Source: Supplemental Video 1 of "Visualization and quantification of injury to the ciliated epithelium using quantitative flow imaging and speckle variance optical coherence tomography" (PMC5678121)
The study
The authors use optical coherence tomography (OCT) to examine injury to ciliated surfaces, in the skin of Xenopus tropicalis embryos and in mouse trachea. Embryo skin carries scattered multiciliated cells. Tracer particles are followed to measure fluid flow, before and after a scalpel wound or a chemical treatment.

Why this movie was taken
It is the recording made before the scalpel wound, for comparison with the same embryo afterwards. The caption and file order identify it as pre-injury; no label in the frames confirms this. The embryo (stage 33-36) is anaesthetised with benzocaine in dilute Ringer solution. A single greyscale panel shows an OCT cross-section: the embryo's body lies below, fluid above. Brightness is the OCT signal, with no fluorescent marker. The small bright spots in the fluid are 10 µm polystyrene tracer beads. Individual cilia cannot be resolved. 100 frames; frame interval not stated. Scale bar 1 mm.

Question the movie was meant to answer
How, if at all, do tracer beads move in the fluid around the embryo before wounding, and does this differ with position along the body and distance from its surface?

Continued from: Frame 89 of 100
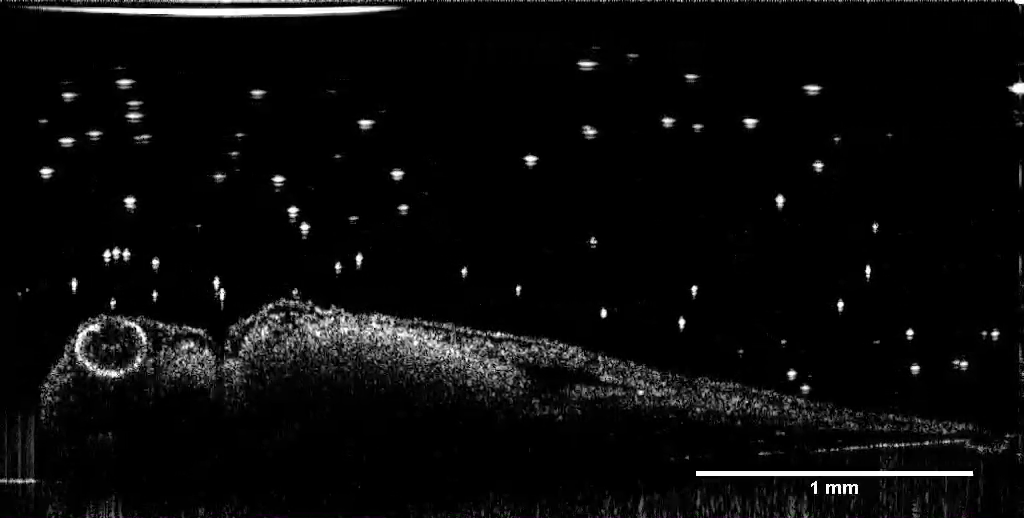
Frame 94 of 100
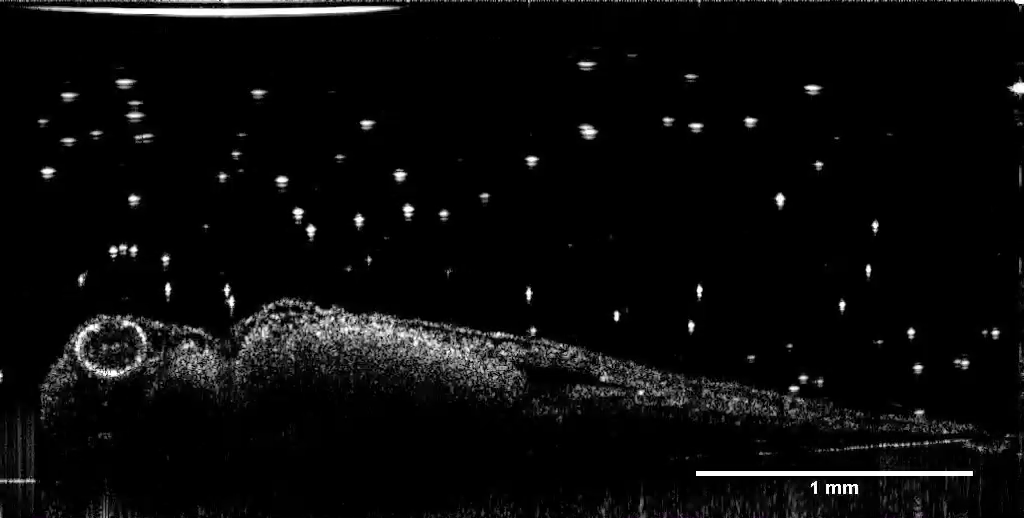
The skin's tailward pump holds steady, and two beads stacked behind the eye now show its drag directly. Roughly 85-115 and 200-215 µm from the epithelium, they begin almost in line; over five intervals the lower advances about 47 µm and the upper about 37, so the lower overtakes. A bead close above the eye moves about 9 µm per interval before fading, against 5 for the three higher ones. Slower flow over the eye thus partly reflects height, although build-up along the head still fits beads at matched heights.

The pair nearing the notch advances about 35-40 µm and sinks 27. Beads within about 40 µm of the tail skin travel roughly 11 µm per interval without lingering, so the thin driven layer still extends along the tail.

Individual beads keep brightening or fading as they advance, while the body outline stays fixed. Sideways movement through the imaging plane remains the likely reason, though the section cannot give its speed.

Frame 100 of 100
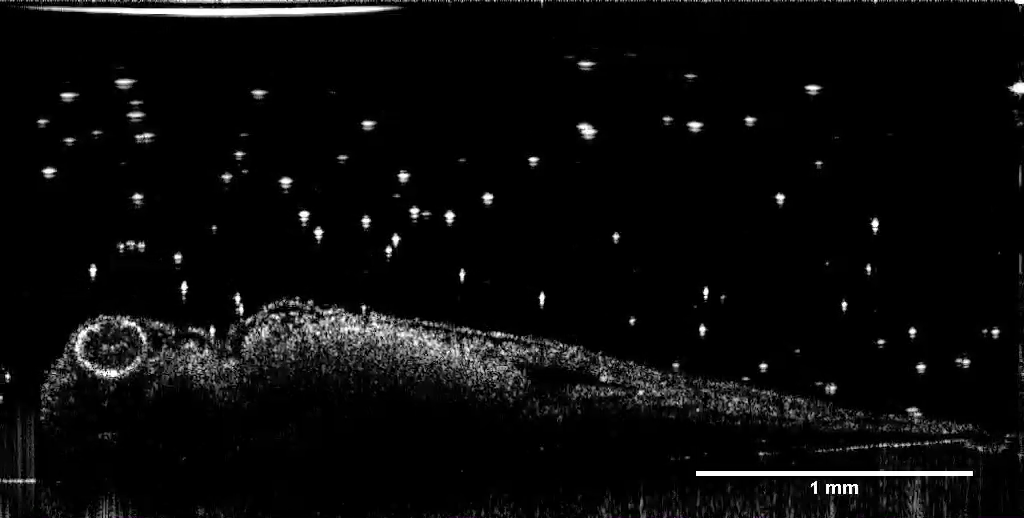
The skin keeps its tailward pump to the end with no sign of weakening, and the pair behind the eye supports the idea of sheltered fluid in the notch. Having advanced at about 8 µm per interval, the pair slows to about 6 as it reaches the recess, sinking about 26 µm. The two stacked beads behind it hold their rates (about 10 and 7), and the lower now leads. Over the posterior body, another stack shows the same drag: about 200 µm above the skin a bead advances 44 µm, at about 320 µm only 22. One grazing the trunk behind the crest moves roughly 13 per interval without sticking.

Inflow at the face and near-still fluid above the tail tip are unchanged. Before wounding, then, flow is fastest beside the skin, fades with distance and weakens toward the tail. Cilia remain the probable motor, since nothing here stops them as a test, and absolute speeds need the frame interval.

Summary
The embryo's skin drives fluid from head to tail, probably by the beating of multiciliated cells, although cilia are not resolved. Flow was already under way by frame 9 and kept its pace: beads 100-200 µm from the skin averaged about 6.3-7.5 µm per interval throughout. The body outline stayed fixed, so muscle is an unlikely source.

Water approached the face, rose over the eye, dipped toward the head-trunk notch, crossed the trunk crest and followed the trunk, probably its flank (frames 24–100). Beads within about 50 µm of the skin mostly moved 9–15 µm per interval, those roughly 100 µm away about 7–9. Beads about 0.7–0.9 mm above the head shifted at most some 40 µm in the whole movie. This decline fits viscous drag from a driven surface (frames 56, 70, 94).

Fluid above the tail tip, called "near-still" in single intervals, in fact rises steadily. Most beads tracked there for 40 frames or more climbed about 0.3–0.7 µm per interval, one by about 60 µm over the movie.

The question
The movie answers this partly. It clearly shows directed tailward motion, fastest near the epithelium and fading with distance (frames 9, 56, 70, 94, 100). Position also matters: fluid enters at the face, builds up along the head (77), slows in the notch and speeds up over the crest (77–89). At about 90–100 µm from the skin, beads covered about 75 µm over the trunk but 41 near the tail tip in the same eight intervals (64).

Absolute speeds need the frame interval. Sideways flow is not measured, cilia are not tested as the motor, and the pre-injury identity rests on the caption. A companion recording helps: around a diffusely injured embryo, beads within 200 µm of the skin hardly moved, whereas before that injury they moved about 5–6 µm per interval. That supports a motor in the skin, if frame intervals match.

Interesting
1. Flow lifts off at the tail and probably recirculates. Tail-tip beads rise while the skin slopes down, and beads more than 0.8 mm above the posterior trunk drift headward by about 16–38 µm. Another embryo recorded before diffuse injury shows a closed loop over its tail. Confidence is high for the drift and moderate for a ciliary cause, since the chamber shapes the loop and convection could add to it. Test: volumetric tracking in a larger chamber, with and without ciliary beating.

2. The notch may shelter slow fluid. A bead sped up from 6 to 12 µm per interval on leaving it (77–89), and a pair slowed on entering (100). Confidence is moderate: narrowing of the stream would also fit. Sparse cilia seem less likely, because the companion speckle-variance volume shows active spots across the notch, thinning only toward the tail tip. Test: model flow over the measured contour.

3. The skin moves grazing beads without visibly holding them (77, 94, 100), so its mucus may resist polystyrene. Confidence is low, because beads leave the plane. Test: compare bead coatings, with mucus labelled or secretory cells depleted.

